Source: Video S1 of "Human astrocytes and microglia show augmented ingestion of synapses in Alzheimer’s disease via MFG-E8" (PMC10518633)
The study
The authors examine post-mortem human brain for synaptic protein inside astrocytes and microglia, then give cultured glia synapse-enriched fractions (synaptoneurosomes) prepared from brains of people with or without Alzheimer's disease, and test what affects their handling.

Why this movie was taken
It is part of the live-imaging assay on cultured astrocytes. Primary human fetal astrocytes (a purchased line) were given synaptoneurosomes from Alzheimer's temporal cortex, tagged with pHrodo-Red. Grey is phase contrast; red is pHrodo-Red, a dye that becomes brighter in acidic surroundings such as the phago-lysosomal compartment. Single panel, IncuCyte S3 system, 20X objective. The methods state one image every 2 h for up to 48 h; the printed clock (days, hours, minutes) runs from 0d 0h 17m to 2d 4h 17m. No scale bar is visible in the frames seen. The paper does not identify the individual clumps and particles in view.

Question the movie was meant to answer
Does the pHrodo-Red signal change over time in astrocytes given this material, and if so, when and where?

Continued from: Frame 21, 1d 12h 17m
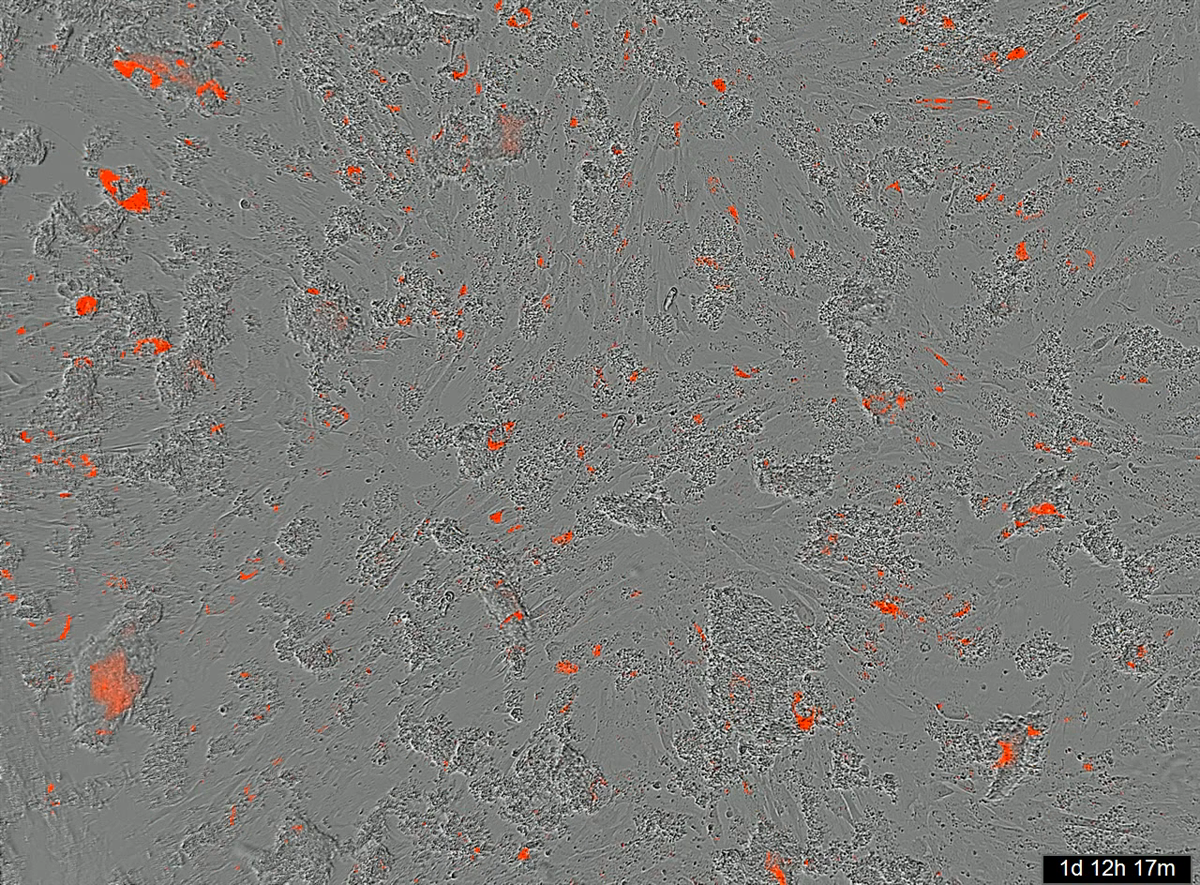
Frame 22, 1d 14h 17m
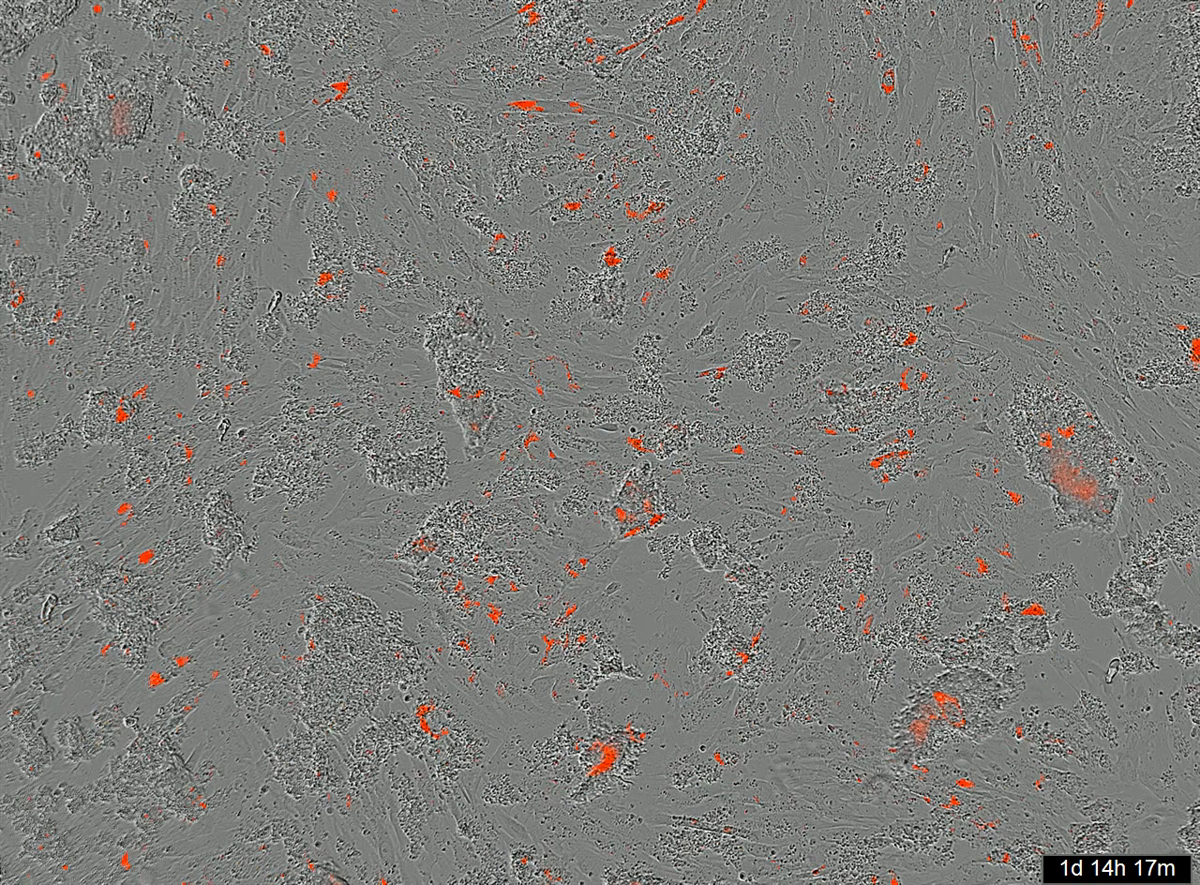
Acidified Alzheimer's-derived material stays in the astrocytes and is still being regrouped, with modest gains and no sign of bulk clearance. The stage has shifted, so the left third of the earlier field, including the round loaded body and the diffuse core, has left view. The newly visible clumps at the right cannot count as new uptake.

Among the astrocytes present at both times, a weak dotted pHrodo ring has become a thicker arc around an oval clear space, probably as phago-lysosomes gather beside a nucleus, although further acidification could also brighten it. The core of the ragged clump to the lower right of the large, mostly unlit mound has grown by about half. The arc at the mound's edge has not grown; it has drawn away from the mound, as a crawling loaded cell would carry it. Meanwhile the triangular clump's basal patch has broken into marginal spots with little change in its total signal, so its deposit is again being redistributed.

In the newly exposed area, elongated astrocytes away from large clumps carry signal beside oval spaces, extending the perinuclear pattern beyond the earlier field.

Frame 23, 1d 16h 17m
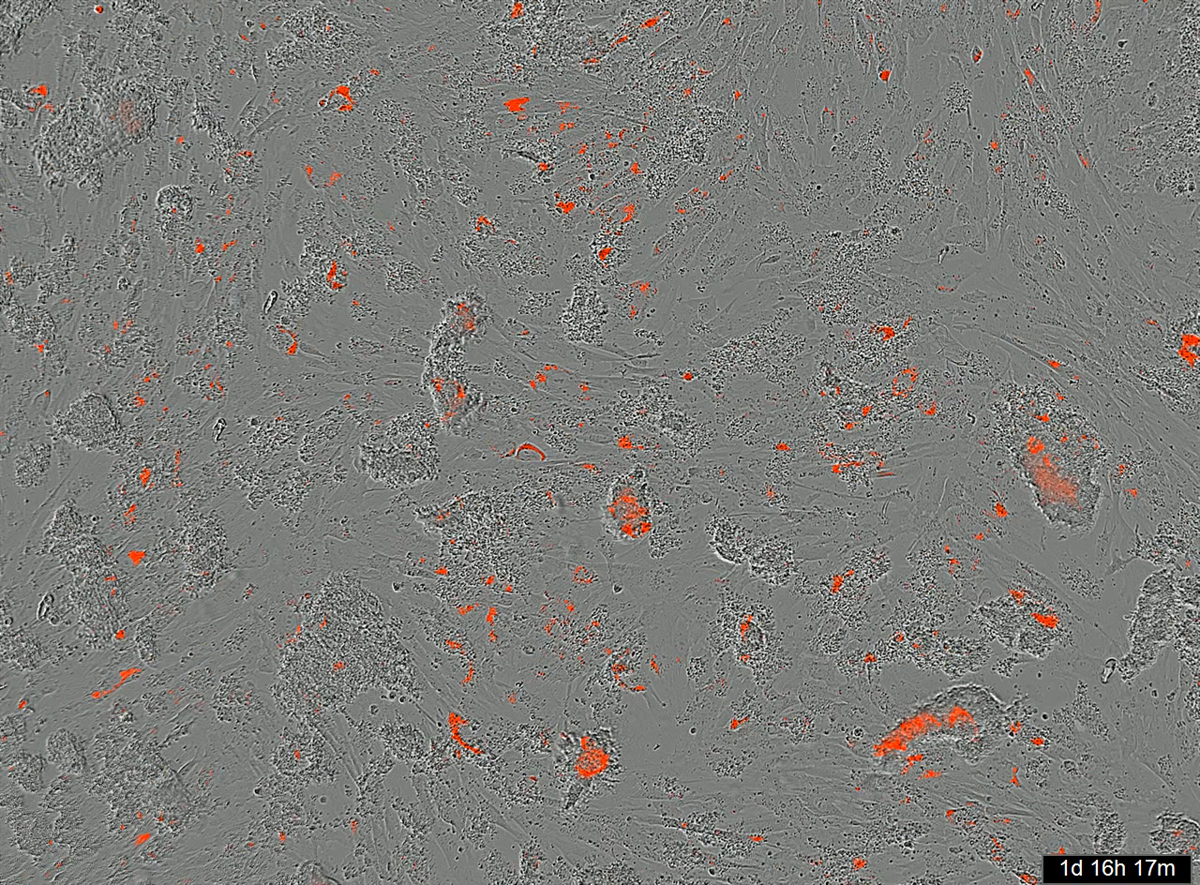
The astrocytes are probably contracting the Alzheimer's-derived material into tighter, separate aggregates while acidified cargo builds up within some of them. In the lower centre and right, loose granular mats have drawn into compact clumps with smoother edges and clearer ground between them, the result expected if cells attached to the material pull on it through actomyosin.

The triangular clump's marginal spots now lie in a smaller, oval clump with a broadly lit interior, so the scattering I noted at 38 hours was quickly reversed. The strongest gain is in the lower-right clump, which has bent into an arch as its pHrodo bands have become a longer, brighter crescent. Crowding and better focus could contribute, but further acidification is plausible. The upper end of the tall central clump, previously almost unlit, also gains signal.

Loss occurs too: a compact clump at the left no longer shows its bright patches, perhaps because loaded cells moved away or were buried. Most material remains unlit.

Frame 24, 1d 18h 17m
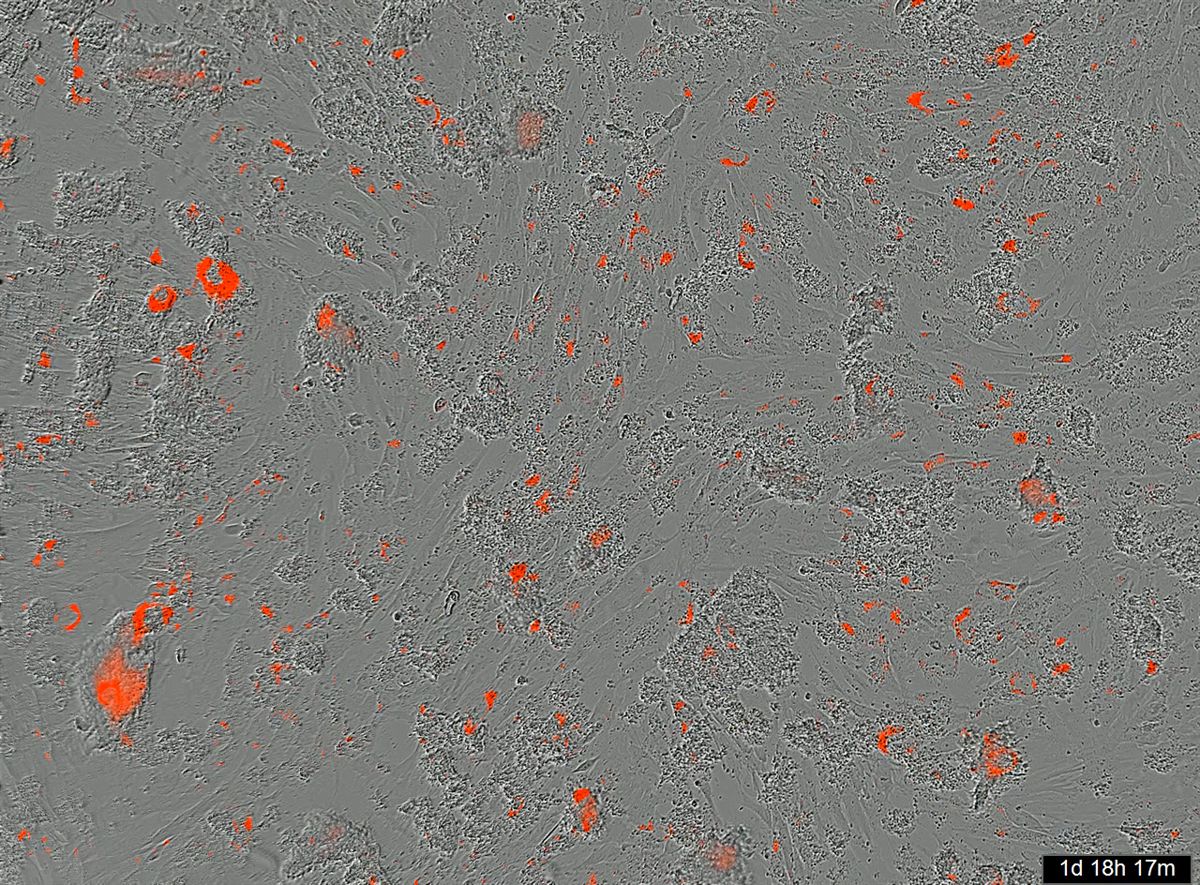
The astrocytes go on rearranging their acidified Alzheimer's-derived material, but over these two hours gains outweigh losses: in the part of the culture seen at both times the area lit by pHrodo rises by about a quarter, some of it perhaps from sharper focus. The stage has swung back, so much of the left has returned to view, last seen at 36 hours. There the heavily lit clump's core is now almost twice as large, and new thick rings stand where none were seen, so loading or gathering continued there over those six hours. Those rings, closed around small centres, fit phago-lysosomes crowding all around a nucleus in compact cells, although cells wrapped around a vacuole or a piece of unlit debris would look similar.

Among structures present at both times, a nearly unlit clump left of the large grainy mound gains a compact lit core and two neighbouring clumps gain bright patches, from new acidification or arriving loaded cells. The tall clump has dimmed at both ends, so its gain at 40 hours did not last. The oval clump's broad interior glow shrinks to an upper core with marginal spots, and the bright clump below it opens toward a ring. Shifting cells or focus explain such quick reversals more easily than digestion.

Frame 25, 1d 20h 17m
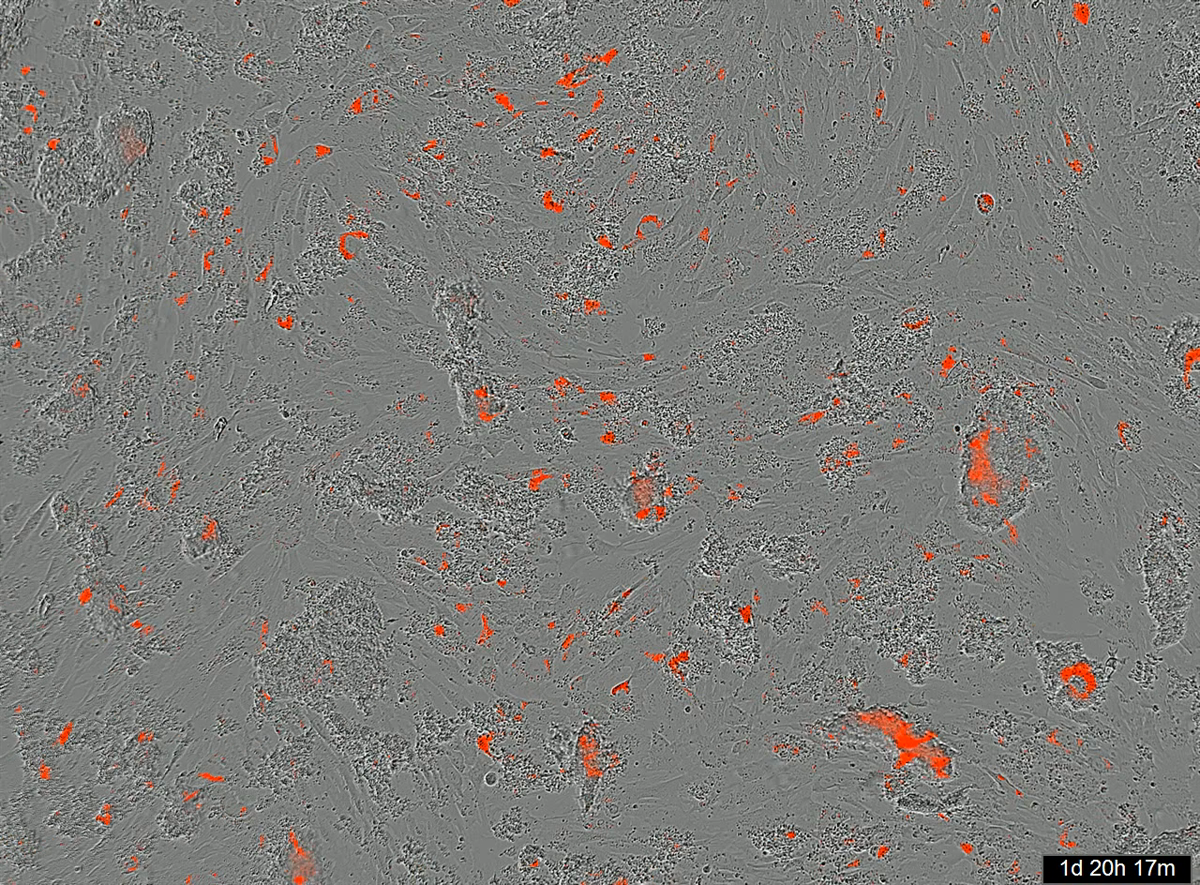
The astrocytes are still redistributing their acidified Alzheimer's-derived material, with a small further gain: the shared area lit by pHrodo rises slightly even though focus is a little softer. The stage has moved again, so the large lit clumps newly visible at the right, including one with a ring, are not evidence of fresh uptake.

Among structures present at both times, the tall clump's lower end regains distinct bright pHrodo spots, so the dimming I noted at 42 hours was temporary and not clearance. A diffuse core at the lower edge has become brighter and denser, from further acidification, regrouping or better local focus. Above the tall clump, a patch at the edge of granular material now curves around a clear space, adding to the pattern expected of phago-lysosomes gathering beside a nucleus.

Elsewhere, the oval clump's upper core fades while spots stay at its base, the opening ring below it has become an elongated band, and a bright clump near the large mound has lost most of its signal. That loss could reflect loaded cells leaving or being buried, or digestion. The mound itself remains almost unlit.

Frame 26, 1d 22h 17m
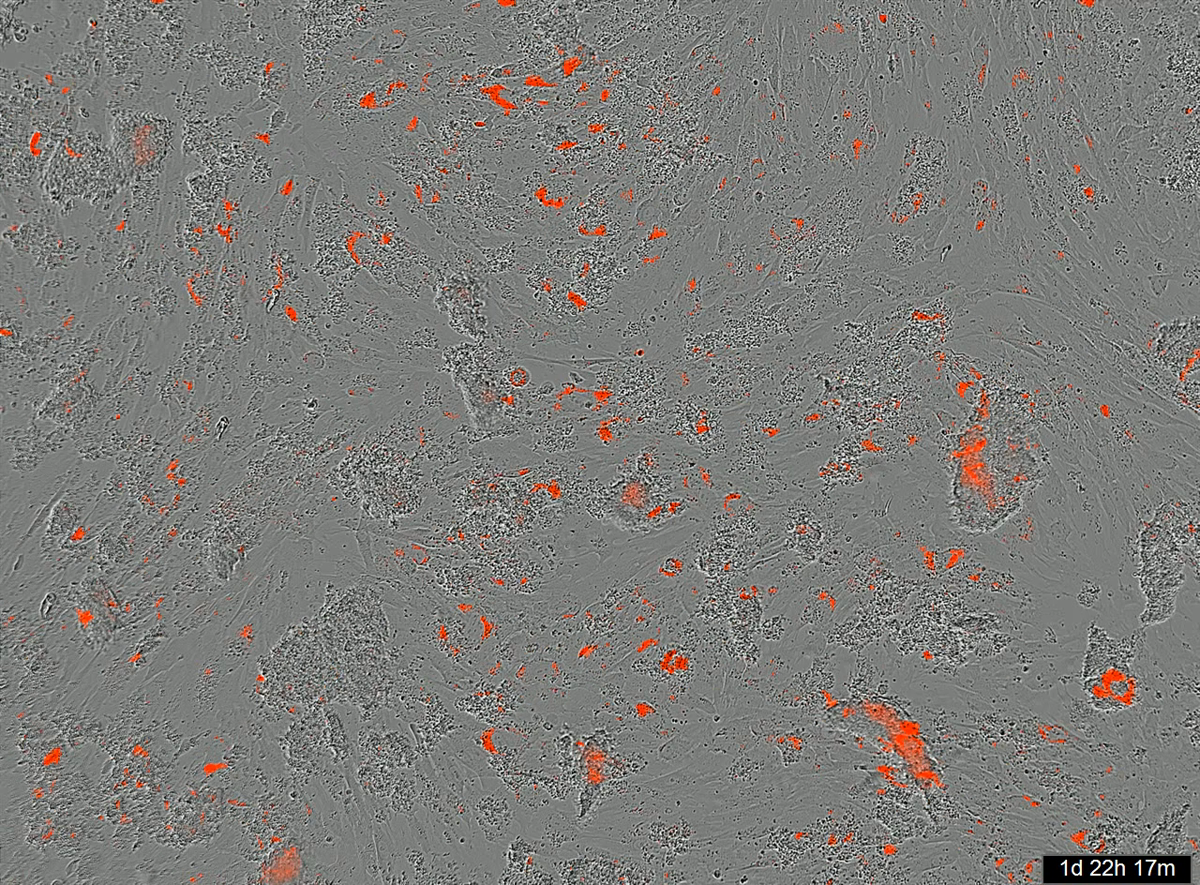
The astrocytes keep their acidified Alzheimer's-derived material but still move it around, with no clear net gain. The field is nearly unshifted, so structures can be compared directly. The tall central clump has lost the pHrodo spots it regained at 44 hours, while a small round body ringed with signal now sits beside its lower end. A loaded astrocyte may have left the clump and rounded up, which would explain that clump's repeated gains and losses better than digestion.

Traction continues around the other deposits. The lower-right clump narrows to a point toward its neighbour, yet its ring stays around a clear centre, becoming more lobed. That persistence suggests a stable cell or compartment rather than loose dye. Signal gathers at the upper edge of the large lit clump, possibly carried in from the patch previously beside it, and the arched clump's branched deposit has become a smoother band. A small clump left of the large mound loses its core, while the mound remains almost unlit.

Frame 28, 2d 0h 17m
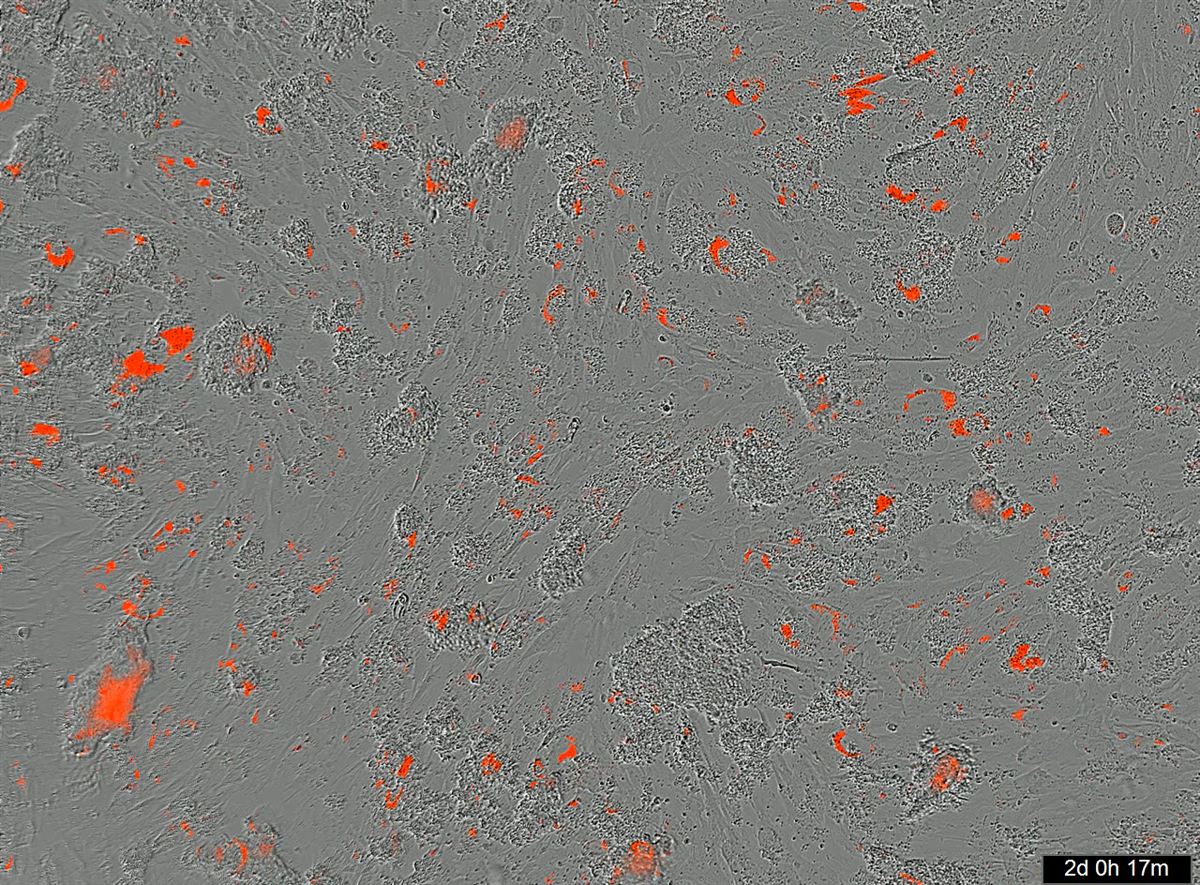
The astrocytes retain acidified Alzheimer's-derived material through 48 hours and keep reshaping the deposits, with no clear culture-wide gain. The stage has moved again, so the large, intensely lit clump at the lower left and the bright patches above it are not evidence of rapid uptake.

Among structures present at both times, pHrodo spots reappear in the tall clump while the ringed round body beside it is no longer distinct. The loaded cell may have respread or rejoined the clump, which fits exchange better than digestion. Left of the mound, loose material has tightened around two lit patches, and the wedge-shaped clump below it has become oval with a broader core. Contraction probably concentrates their cargo, though further acidification is possible.

The lower-right ring opened on one side by 47 hours but still curved around the same clear, round centre, before it left view at 48 hours. That keeps a nucleus, vacuole or engulfed particle as the likely centre, with loaded compartments moving around it.

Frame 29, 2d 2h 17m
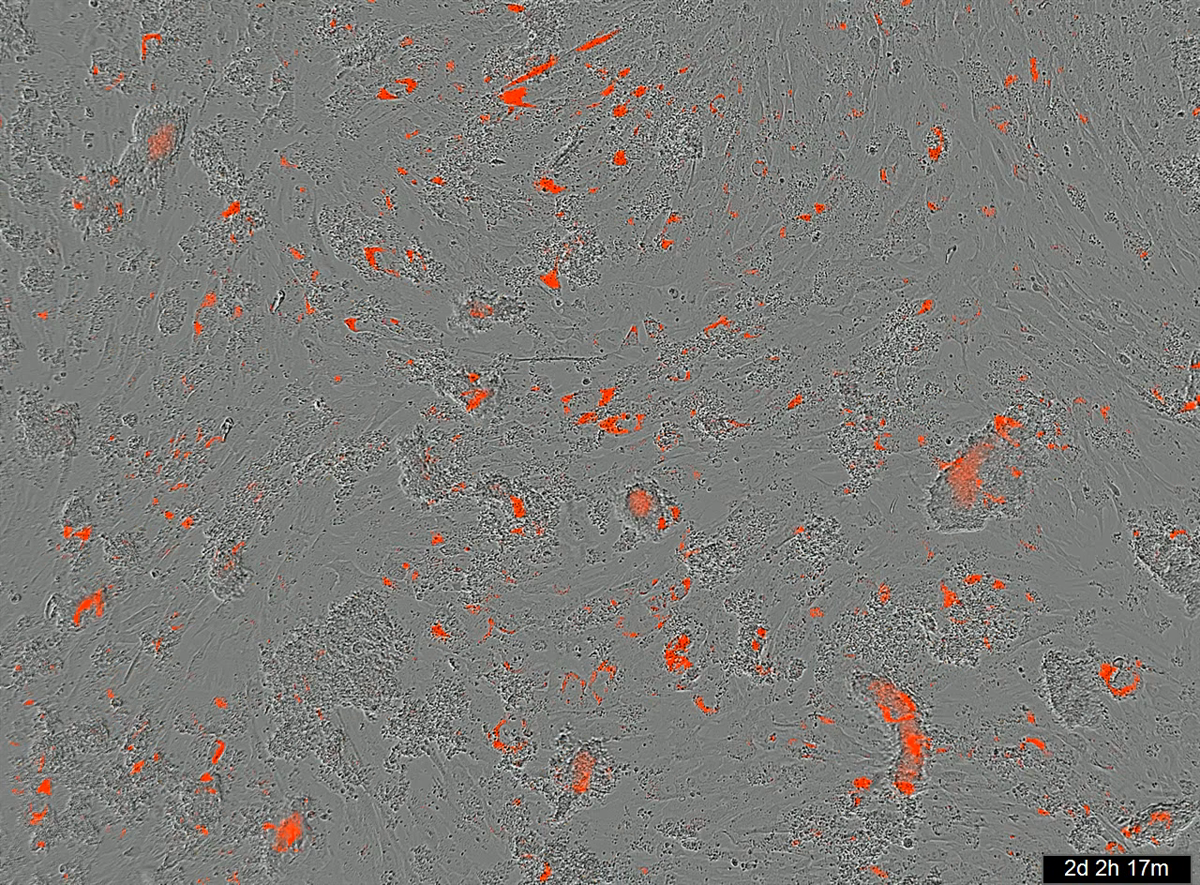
The astrocytes are still adding to and reshaping their deposits of acidified Alzheimer's-derived material. In the part of the culture seen at both times, the area lit by pHrodo rises by about a fifth, despite slightly softer focus, so a real rise is likely. The stage has moved sideways again, so the large lit clump, the long intense column and the bright ring that have come back into view at the right are not counted in this.

Among structures present at both times, the two pHrodo patches in the clump left of the mound now form one arched band, probably as loaded cells or their phago-lysosomes are drawn together. Right of centre, an open arc and its neighbouring patch have become separate spots beside a closed ring around a clear oval, which would fit cargo gathered around a nucleus. Near the top, a spiky cluster has stretched into long, straight streaks, probably within extending processes. The cluster at the mound's right is larger and denser, from further acidification or crowding.

The mound itself holds only a few weak puncta, so most of its material still has not reached strongly acidic compartments.

